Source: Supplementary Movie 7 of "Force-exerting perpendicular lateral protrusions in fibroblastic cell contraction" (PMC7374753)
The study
The authors make suspended polystyrene fibres (about 250 nm diameter, spaced about 8–10 µm apart, coated with fibronectin) as a model of aligned extracellular matrix. They film live cells on them, examine the cells' shape and protrusions, and use fibre bending to estimate forces.

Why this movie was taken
It is part of the basic description of the surface and edges of elongated cells on aligned fibres. The view is a single greyscale panel that looks like phase contrast; no fluorescent marker is visible, so actin is not reported directly. The thin, roughly horizontal dark lines are the fibres. The cell type is not stated for this movie; the Methods describe culture of human bone marrow-derived mesenchymal stem cells, so these are likely, but this is unsure. No drug treatment is mentioned. The printed clock (hours:minutes:seconds) runs from 00:00:00 to 00:29:01; about 158 distinct frames suggest roughly 11 s between images. Scale bar 20 µm.

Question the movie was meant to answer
What does the membrane of a cell stretched along parallel fibres do over time, where is it active, and does the location of activity change?

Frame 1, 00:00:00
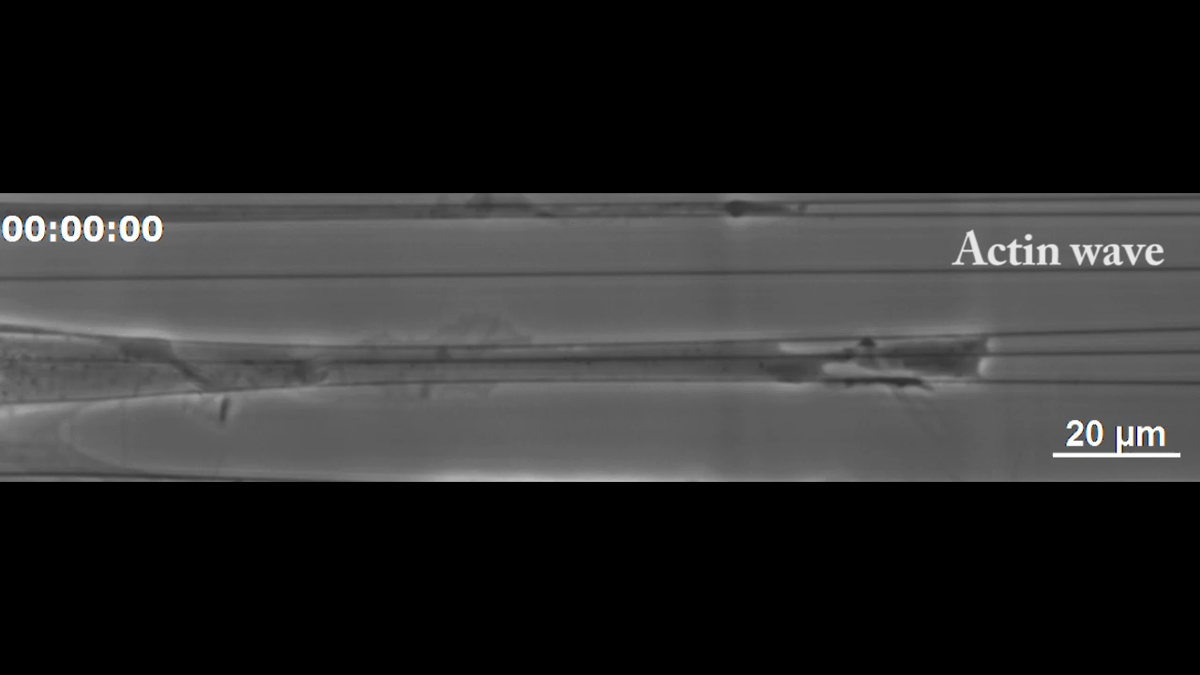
A single elongated cell, probably a human mesenchymal stem cell, is stretched along about three suspended, fibronectin-coated fibres. Cells like this grip fibronectin through integrin adhesions, and actomyosin tension between those adhesions holds them long and narrow. At their edges, Arp2/3-driven actin branching pushes the membrane out into thin sheets and ruffles, which persist if they find something to adhere to and otherwise fold back. Here adhesive surface exists only along the fibres, so the movie asks where the membrane stays active and whether that activity travels. The title "Actin wave" is the authors' interpretation: phase contrast shows thickness and density, not actin itself.

The cell is already spread and polarised. Its thicker body tapers into a process over 100 µm long, ending in a dense, blunt sheet that bridges neighbouring fibres. Behind this tip the cytoplasm is split by clear gaps, so the end is joined to the rest by narrow strands along the fibres. The outer fibres lie closer together along the process than beside the body, which may reflect inward pulling. A faint, ruffled veil extends past the upper fibre midway along the process, and small projections leave the lower edge, suggesting lateral as well as terminal activity. One frame cannot show whether the tip is advancing or retracting.

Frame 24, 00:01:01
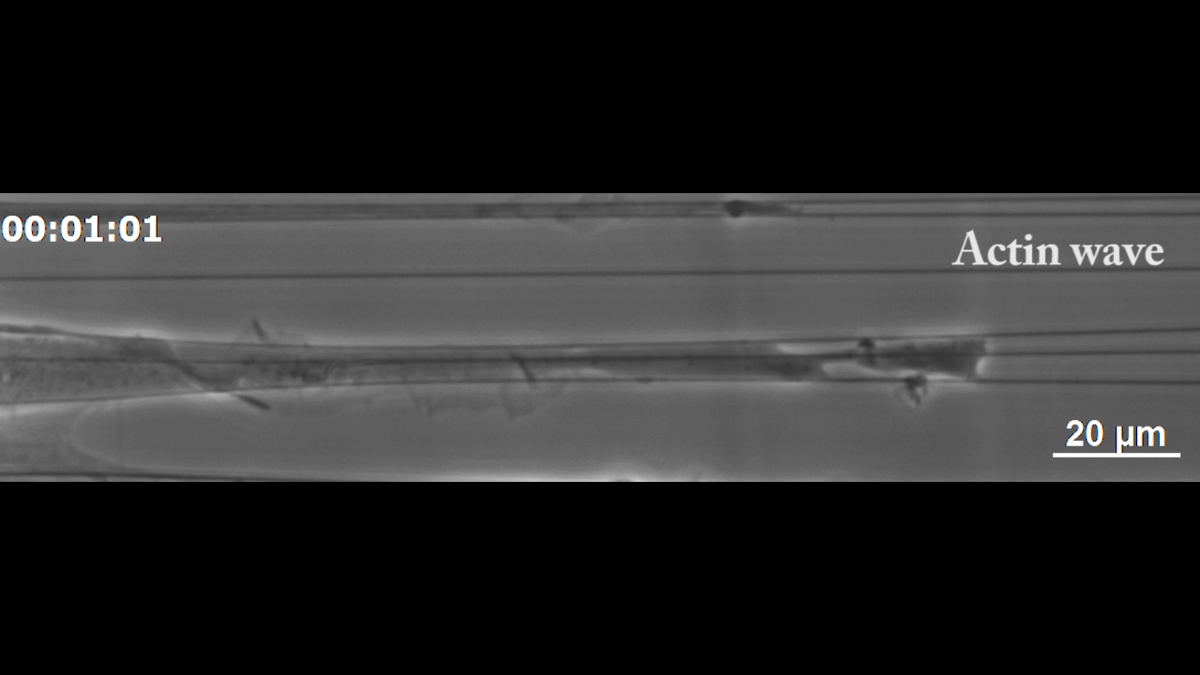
Within a minute, the cell has remodelled its flanks while its end stayed put, so the fastest activity is lateral. Midway along the process, the ruffled veil past the upper fibre has gone, and faint sheets now extend roughly 5 µm below the lower fibre, with a dark oblique fold crossing the process. The membrane may have swung around the fibres, or one ruffle folded back as another grew; this single time step cannot separate them. A neighbouring cell on the top fibres shows a similar switch of sides.

Nearer the body, a thin sheet with a dark rib rises above the process, and an oblique ridge now continues past its lower edge. The rib is perhaps bundled actin or membrane seen edge-on. Near the tip, the dark strand along the lower fibre has given way to a crumpled clump, as expected if unsupported membrane folds up. The blunt end and fibres barely move, suggesting that adhesions and tension hold while peripheral actin turns over.

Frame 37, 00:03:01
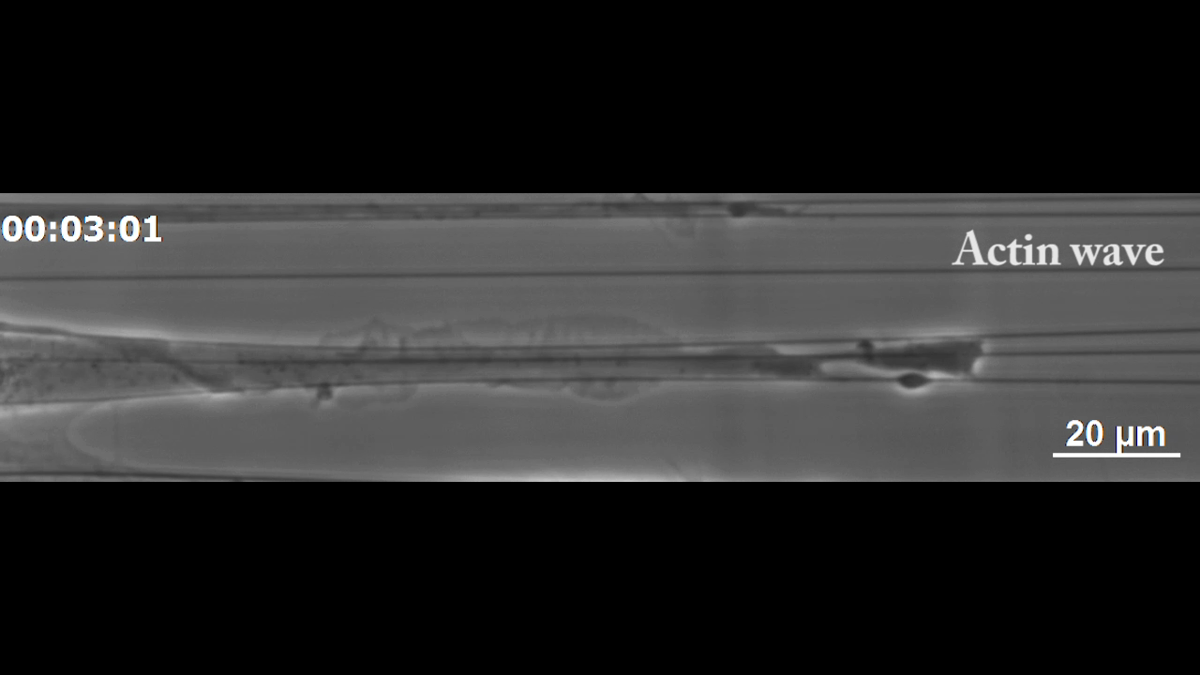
The cell has moved its main protrusive activity back to the upper flank, where a thin, pleated veil now runs nearly 60 µm along the process and reaches about 5 µm beyond the upper fibre. The sheets below the lower fibre largely withdrew first, leaving short folds and a spike along the upper edge; the veil opened within the next minute. Fresh actin branching could push membrane out at that rate, but an existing fold swinging into view would look the same. Smaller sheets also reappear below the lower fibre, so one flap simply changing sides cannot explain everything; several ruffles, or a sheet wrapping the process, fit better.

The clump near the tip has rounded into a smooth, spindle-shaped bead on the lower fibre, probably membrane and cytoplasm pulled compact by tension. The blunt end and fibres stay put, so lateral ruffling is not yet advancing the cell. The clock indicates one view per minute, too coarse to establish a travelling wave.

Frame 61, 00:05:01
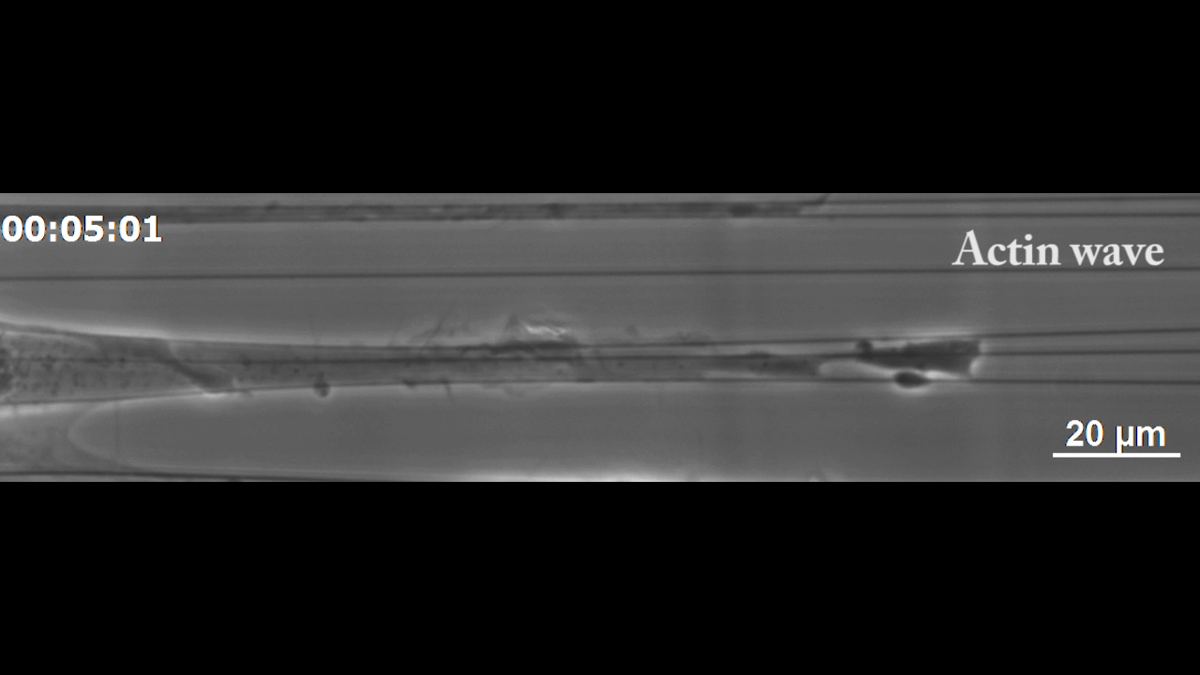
The cell is now gathering its flank sheet inward rather than extending it. By 00:04:01 the upper veil has shortened from nearly 60 µm to about 35 µm and is framed by two dark ribs, perhaps bundled actin or folded edges under tension. Opposite it, the lower sheets have withdrawn, leaving a smooth, thick band along the lower fibre. A minute later the lower band is gone, and the veil has crumpled into a dense ridge roughly 13 µm long on the upper fibre, with an oblique fold crossing the process. Its bright crest probably marks membrane tilted out of focus.

The sheet extends into a gap with nothing to grip, so it probably folds back as actin flows rearward and disassembles. Thickening on one flank and then the other favours a sheet wrapping around the process, though separate ruffles remain possible. Activity stays centred on the same stretch, with no clear travel toward the tip. The tip and bead hold still, so this turnover still produces no net advance.

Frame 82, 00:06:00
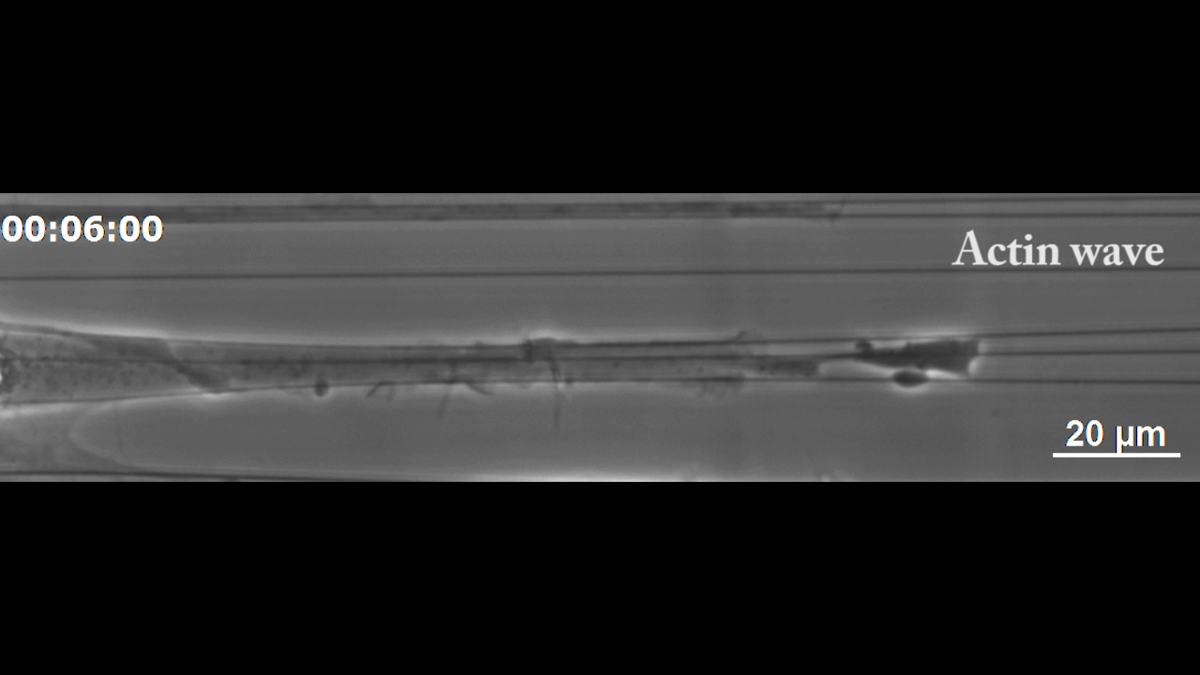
The cell has moved its lateral activity to the lower flank again. The crumpled veil above the upper fibre has collapsed into a compact, square-edged patch between the upper and middle fibres, and a smooth dark band runs about 30 µm along the upper fibre toward the tip. This mirrors the thickened lower band seen at 00:04:01, so withdrawn membrane and actin probably pack against a fibre before being reused or disassembled.

Below the lower fibre the cell now sends out several oblique ribs, the longest reaching about 7 µm into the gap. They could be actin-bundled spikes or folds of a sheet too thin to see. The longest rib runs from the compact patch across the process and past its lower edge, which strengthens the case for a fold wrapping around the process, though its direction of movement is unresolved. Small tufts have also appeared closer to the tip on both edges, but one step does not establish travel. The tip and bead stay anchored.

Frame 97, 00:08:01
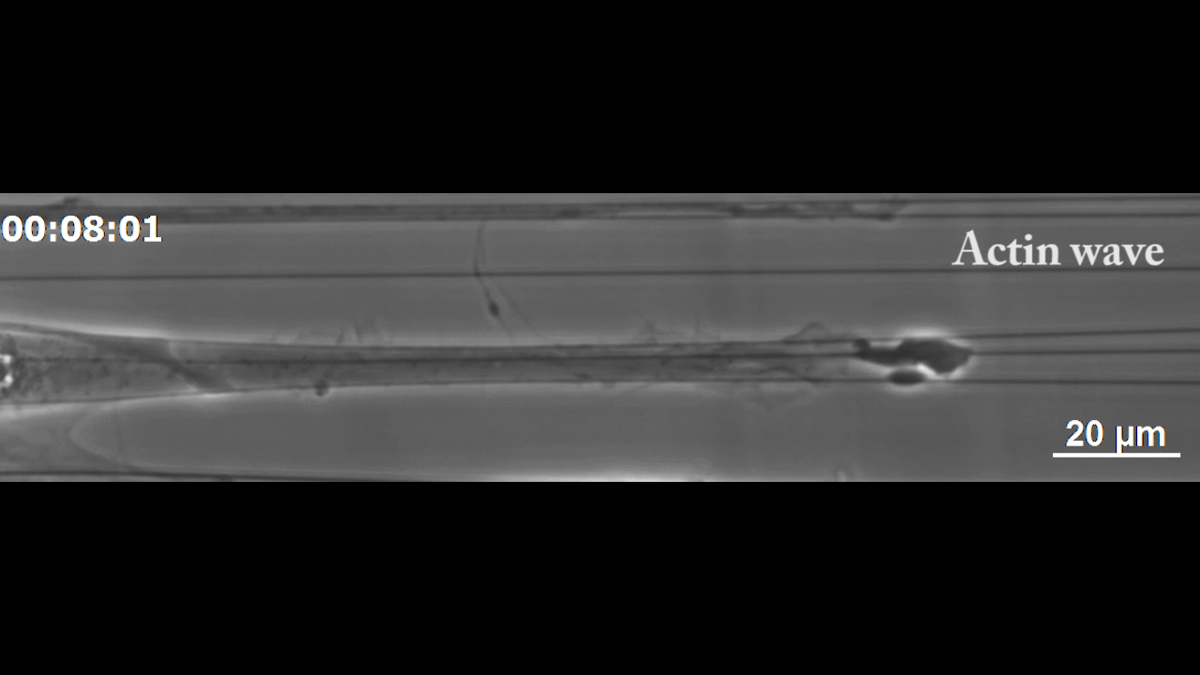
The cell now ruffles over a longer stretch of its process, and the activity has spread toward the tip. By 00:07:01 the compact upper patch and long rib have gone, while a dense swelling sits on the lower fibre about 17 µm closer to the tip. A minute later it too has dispersed, and thin folded sheets flank the process just behind the tip. This sequence fits a ruffle travelling tipward, although successive separate ruffles remain possible. Nearer the body, short lower ribs give way to an upper ribbed veil, repeating the side-switch and again suggesting wrapping.

The tip is no longer quite still: its blunt end has rounded and drawn back 1–2 µm, probably because an end adhesion loosened under tension. At the other end, bright granules come into view within the body and move slowly tipward.

A thin strand now crosses the gap from the upper edge of the process, where the collapsed patch stood a minute earlier. It carries a swelling, passes a small node on the bare fibre and continues toward the neighbouring cell. The study calls such threads twines, and another of its movies shows a ruffle's ribs separating into them within about half a minute. This strand is therefore probably membrane the ruffle left across the gap, though the neighbour could have sent it.

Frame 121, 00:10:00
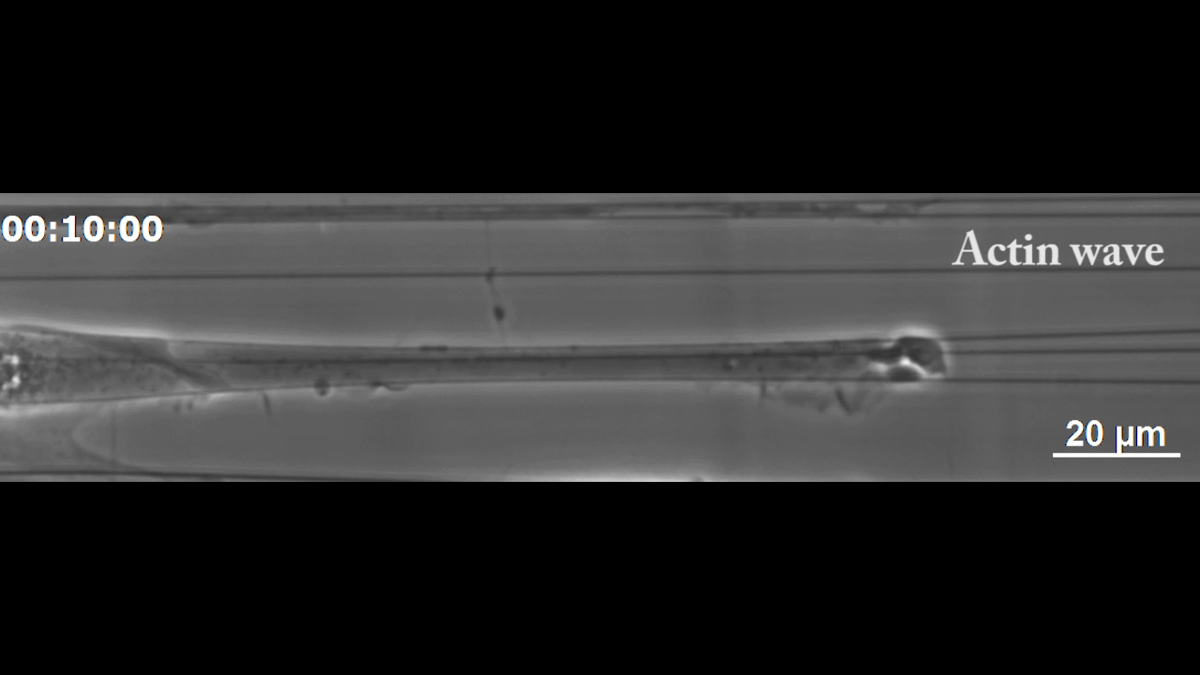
The cell is now drawing in its end while concentrating its ruffling just behind it. The blunt tip retracts about 4 µm in two minutes, more in the second than the first, and its front becomes steeper. The bead on the lower fibre hardly moves, so the cell is probably losing grip at the outermost adhesions while holding on further back. Meanwhile the process fills part of the gap behind the tip, a few micrometres forward, perhaps as retracted material merges with it or fresh sheet grows in.

The thin sheets behind the tip first crumple into a dense folded zone about 20 µm long on both edges. A minute later the cell has cleared its upper edge and displays a sheet reaching about 5 µm below the lower fibre, with a V-shaped fold. Midway ruffles have shrunk to small remnants, which supports ruffles travelling tipward, although one view per minute cannot show that the same membrane is carried along.

The strand across the gap has largely faded to beads that have barely moved, favouring a breaking or thinning tether over drifting debris.

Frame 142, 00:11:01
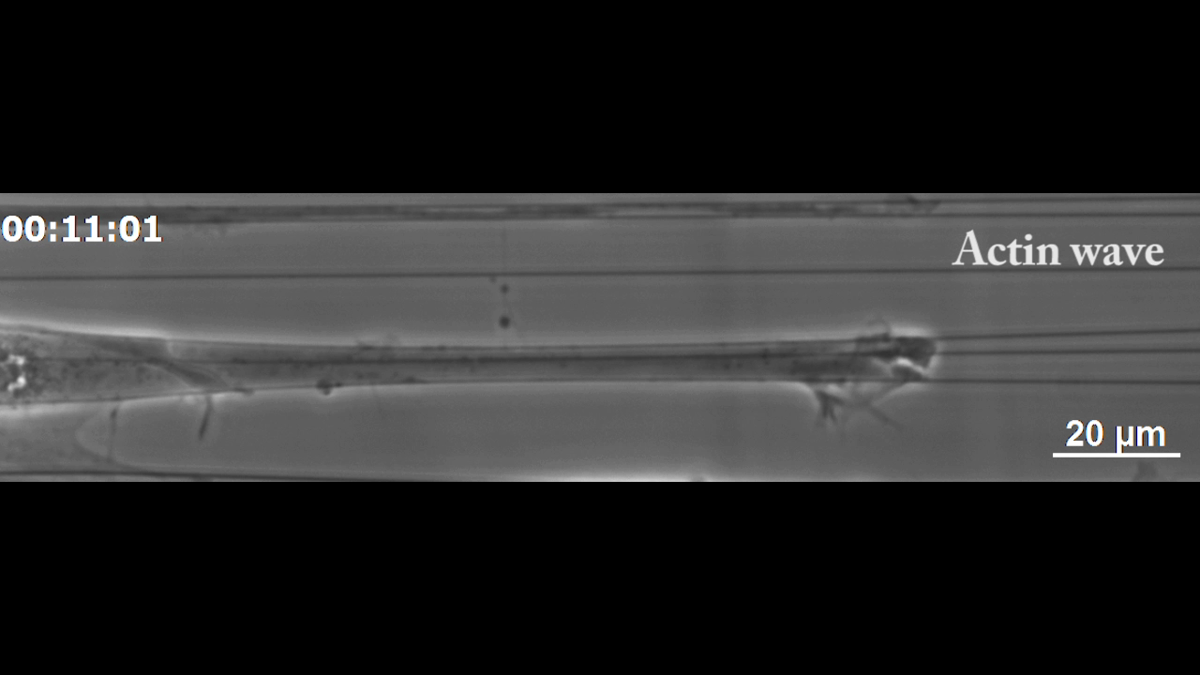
The cell is now extending membrane on both flanks just behind its tip, even as the tip continues to draw in. Below the lower fibre, the broad sheet with its V-shaped fold has become a tighter cluster of branching ribs, centred about 5 µm closer to the tip and reaching about 7 µm into the gap. A small looped veil has opened opposite it, above the upper fibre. Further tipward displacement, with remnants midway shrinking, supports a travelling ruffle, but a sheet regrowing in a new place could look the same.

The tip retracts only 1–2 µm, slower than before. Its front has pulled up from the lower fibre and the bead there is smaller, perhaps because that grip is failing and its contents are rejoining the process.

Nearer the body, the oblique fold now continues as a rib about 6–7 µm below the process, so the cell still ruffles there too. The beads across the gap have lined up along a faint strand, and the lowest has moved 1–2 µm toward the process. The tether is therefore probably still joined to the cell and starting to be drawn in; in model membrane tubes, a sudden rise in tension forms similar beads (PMC9950420).

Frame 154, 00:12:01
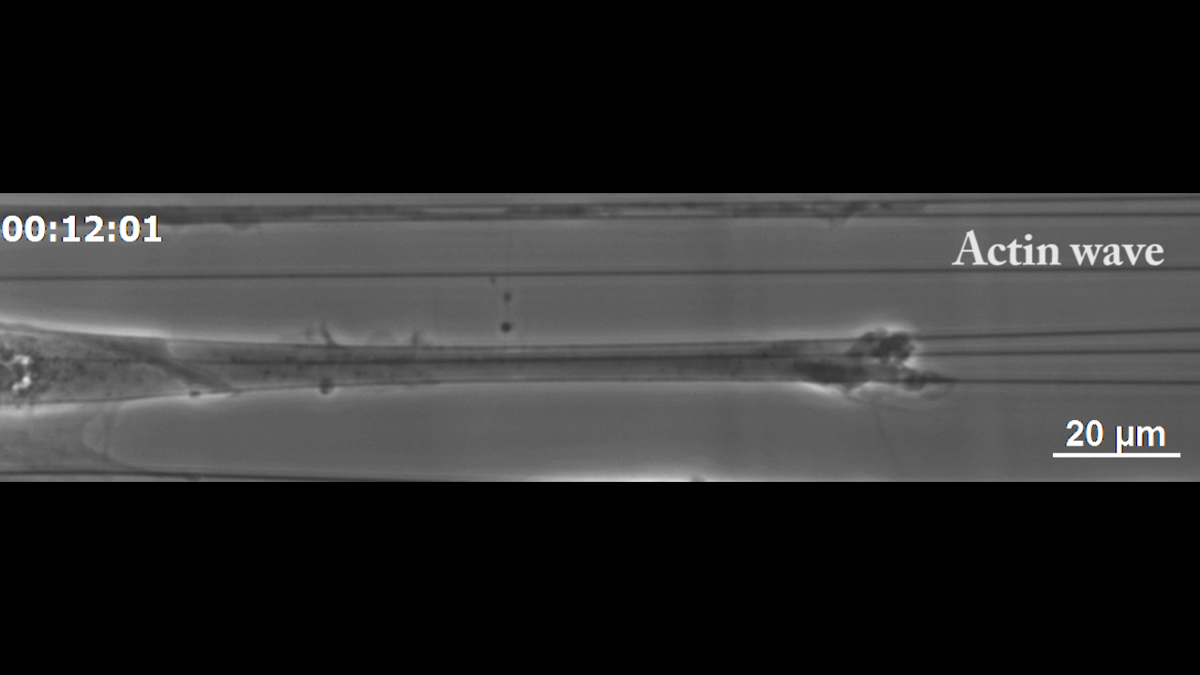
The cell's end now behaves as two parts: it pulls in along the upper fibres while pushing out along the lower one. The upper lobe retracts nearly 4 µm and crumples into a dense, irregular clump, probably because adhesions there yielded to tension. Meanwhile a thin pointed extension advances about 3–4 µm along the lower fibre, and greyer material partly fills the gap between the lobes. I suggested that the lower grip was failing; this extension argues against that.

The rib cluster below the lower fibre has largely withdrawn, and a dense patch has appeared beside it within the process, consistent with sheet folding back onto the cell. The extension starts just as this front ruffle reaches the end, so the ruffle may be supplying membrane and actin to it. A faint thread about 10 µm long still crosses the gap, perhaps a filopodium or retraction fibre.

Nearer the body, the long lower rib has gone, while spikes and a looped veil rise from the upper edge midway along the process. This renewed ruffling far behind the tip argues against one single wave and suggests repeated bursts, each of which could still travel tipward. The beads of the upper tether have crept about 1 µm closer to the process.

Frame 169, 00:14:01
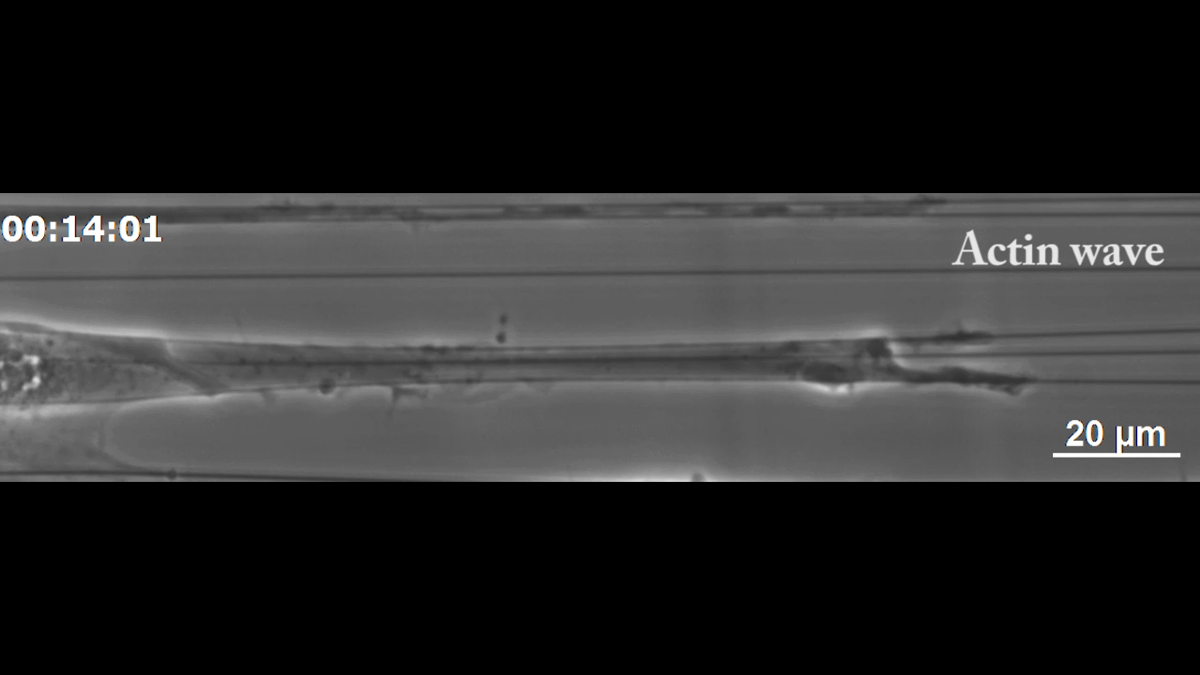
The cell has switched its end from retraction to fast, fibre-guided protrusion. Its lower arm advances about 9 µm along the lower fibre in the first minute and about 4 µm in the second. The upper arm starts later: a looped veil opens first, then gives way to a slender, dense extension reaching roughly 9 µm further along the upper fibre. The switch follows within about three minutes of flank ruffles reaching the end, so they may have delivered membrane and actin for this growth; the preceding retraction may also have freed material. New integrin adhesions probably secure the arms.

Between the arms, the edge is drawn into a concave arc beside a compact knot left from the crumpled upper lobe, as expected where tension pulls unsupported membrane inward. Ribs hanging about 5 µm below the lower arm disappear by 00:14:01 as the arm thickens, probably by folding back onto it.

Midway, ruffling moves from the upper edge to folded ribs below, then shrinks to spikes and faint sheet. This new activity begins far behind the end, so the cell ruffles in repeated bursts. The tether's beads have been drawn down to the edge of the process. At the body, the web between the fibres now also moves tipward, by a little over 1 µm in these two minutes.

